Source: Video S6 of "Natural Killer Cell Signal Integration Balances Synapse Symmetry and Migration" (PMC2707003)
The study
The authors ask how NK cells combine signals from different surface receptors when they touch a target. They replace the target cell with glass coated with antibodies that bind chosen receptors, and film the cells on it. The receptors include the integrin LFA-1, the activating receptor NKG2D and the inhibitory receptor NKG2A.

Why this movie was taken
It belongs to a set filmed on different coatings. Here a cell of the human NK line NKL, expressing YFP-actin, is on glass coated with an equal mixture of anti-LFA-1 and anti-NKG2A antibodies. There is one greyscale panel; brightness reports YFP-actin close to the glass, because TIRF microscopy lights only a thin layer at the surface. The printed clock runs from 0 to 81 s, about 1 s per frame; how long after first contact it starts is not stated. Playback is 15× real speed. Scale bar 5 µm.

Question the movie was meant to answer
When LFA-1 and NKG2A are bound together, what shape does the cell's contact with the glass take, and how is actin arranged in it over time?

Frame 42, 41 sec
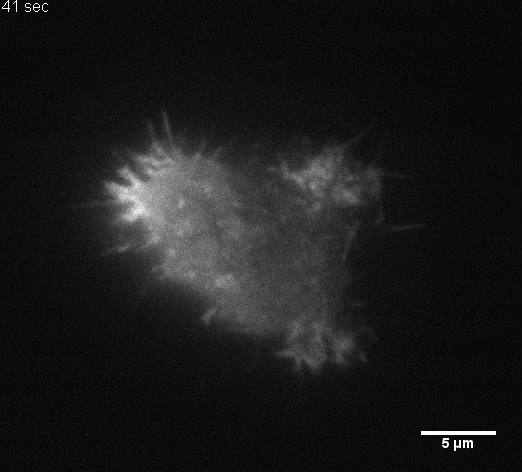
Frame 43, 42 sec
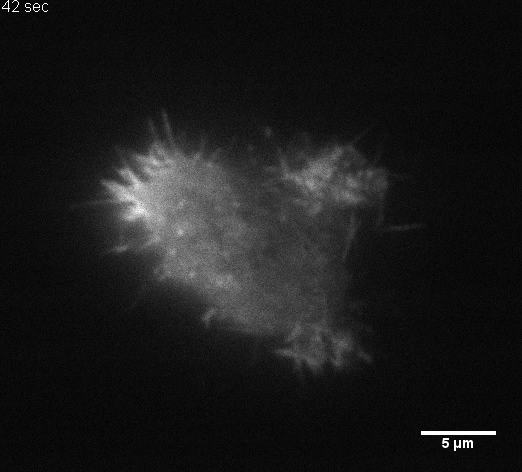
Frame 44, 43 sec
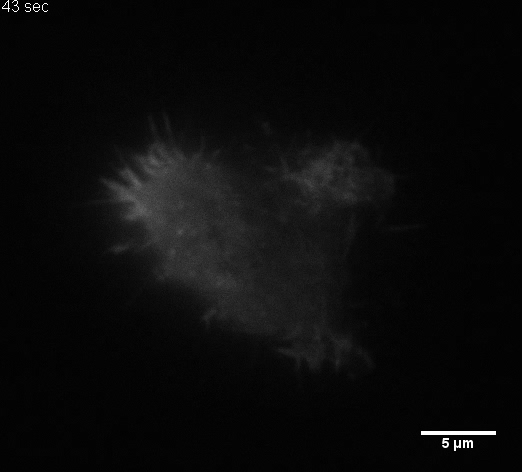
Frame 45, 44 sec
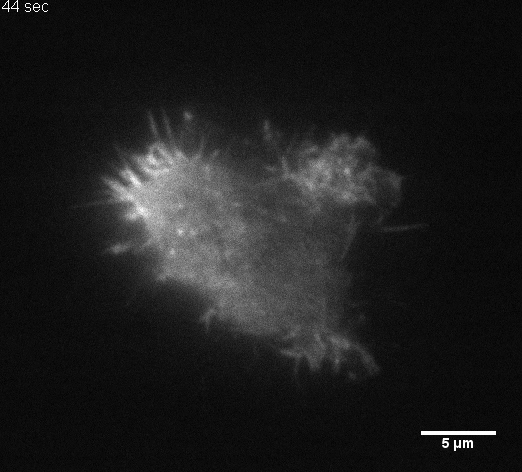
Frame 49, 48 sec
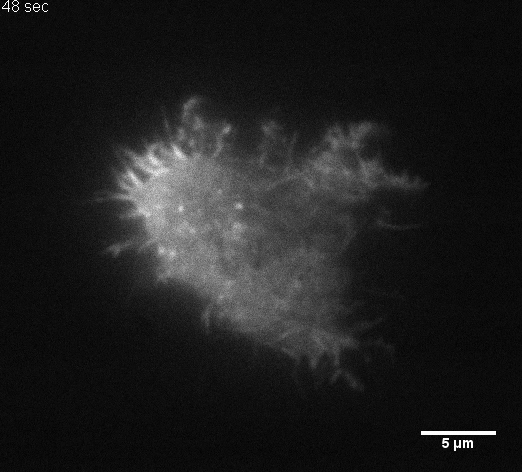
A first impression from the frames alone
Edge actin activity may travel around the outline in one direction for about 40 s. Frames: the notes treat these events as separate local episodes, but the brightest new YFP-actin edge structures form an ordered series of neighbouring positions. The upper front corner mesh (41-46 s) is followed by the upper-flank ruffle and band (44-60 s), the wedge at the base of the rear spike (about 70-74 s), the lower rear strip (76-78 s) and the foci outside the lower margin (79-81 s). Together they cover roughly half the outline in one sense. Established: excitable actin networks in other cells can send waves sideways along the edge. Inference: a circumferential wave could keep the cell polarised at any instant, yet round it without a ring or net translocation. Against it: the lower-side bright point is active from about 60 s, out of sequence, activity is weak from about 60 to 68 s, and before 41 s activity alternates between the front corners without a steady direction.

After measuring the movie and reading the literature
Separate edge actin bursts, not a circling wave
In the one natural killer cell filmed on this coating, the patches of actin that flare around the edge between 41 and 81 seconds are real, but tests of the whole edge do not show one wave travelling around the cell.

The tests that a circling wave needs did not clearly support it, and the decisive one, other cells on LFA-1 plus NKG2A, cannot be run: there is one cell in one movie.

The first reader noticed bright actin structures appearing in turn around this NK cell, from the upper front corner at 41 s, over the upper flank and rear spike, to the lower rear margin at 80 s. These structures are real. Half-maximum onsets at hand-picked sites are 41 or earlier, 45, 56, 71, 75 and 77 s, though the last, the outer foci, are very faint.

Once the whole edge is unwrapped, places mostly brighten and fade where they are. A constant-speed wave fails in texture (p=0.125, and the best line runs the other way) and edge velocity (p=0.525). Brightness gives p=0.015, but only over about 120 degrees, and 0.13-0.54 after slow trends are removed. Allowing uneven speed gives p=0.98, 0.12 and 0.78 in the claimed direction. Automatically detected bursts give p=0.28, 0.07 and 0.033; the last is one of six tests on 12 events. Texture bursts follow one another equally often in both directions (16 and 16). The lower side point (about 59 s) and lower-left edge (58-65 s) precede the rear spike, out of order. Protrusion at 39-44 s is almost simultaneous from 10 to 120 degrees.

The tests do see waves. Injected waves of twice the usual variation were recovered in texture and brightness, and texture caught the fan sliding rearward at 0-20 s; brightness and velocity missed that fan. Weaker waves could be missed, and three uncorrected results lean the claimed way, so a short front-to-flank relay remains possible.

In 0 of 4 other TIRF movies was circling consistent; 4 of 60 tests reached 0.05, about chance.

The best reading is separate bursts at the edge of a polarised cell whose contact shrinks from about 233 to 188 square micrometres. That the late rear structures reflect retraction is inferred; the cause is untested.

The paper uses this movie only for asymmetry unaffected by NKG2A. Its still in Fig 3A looks like an early frame, and perimeter maps exist only for other coatings. Sideways, even circumferential, edge activity is known in fibroblasts, reviewed for many cells, and front-to-back protrusions are known in Dictyostelium. Nothing new is established.

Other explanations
1. One wave circling about half the outline in 40 s. For: hand-picked order and the three uncorrected CCW leanings. Against: texture path p=0.98, velocity path p=0.78, brightness path p=0.12, bursts out of order, nearest-neighbour bursts 16/16 in texture. About 4%.
2. A short sideways spread from upper front corner to upper flank (about 0 -> 115 deg, 41-60 s), then unrelated rear events. For: onsets 41 or earlier, 45, 56 s; brightness line p=0.015. Against: no velocity lag, p=0.13-0.54 after detrending, flank band also flared at 15 and 36 s. About 12%; not excluded.
3. Slow front-to-rear shift of brightness as the front retracts or the membrane changes height. Explains why the brightness signal fades on detrending; a likely contributor but cannot make the discrete structures. No reference channel to test it.
4. Display artefact or splice: only frame 44 differs in scaling. Under 2% as the cause.

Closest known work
PMC2581916 (opened, passages), nearest: spreading fibroblasts, edge activity moves sideways at 0.38 um/s and in some cells travels round the whole circumference; it cites Dobereiner 2006 on lateral membrane waves and T cells lacking PKC-theta. Same: the proposed phenomenon and the perimeter-map method. Differs: coherent there, not shown here; other cell type.
PMC10332813 (opened, passages): review of laterally travelling edge waves and of actin waves in neutrophils and T cells.
PMC3305346 (opened, passages): Dictyostelium protrusions travel from front to back along alternating sides; resembles the 0-20 s fan, not the 41-81 s sequence.
PMC2707003 (source, opened): actin waves in the NKG2D ring.
PMC5762918 (abstract only): fast cortical waves in immune cells.
Left as new: nothing established.

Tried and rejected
A moving-centroid map was replaced by a fixed centre. Checks returned no output and were rerun smaller. The brightness hit (p=0.015) was not accepted: about 120 deg only, and lost on detrending. The velocity-burst hit (p=0.033, 12 events) was not accepted: one of six tests, with no support from the velocity path (p=0.78). Frame 44 dimming is display scaling. Hand-picked onset order has no fair p value, because sites were chosen after viewing; automatic bursts were used instead. Not possible: other cells on this coating, LFA-1 or actin perturbation.

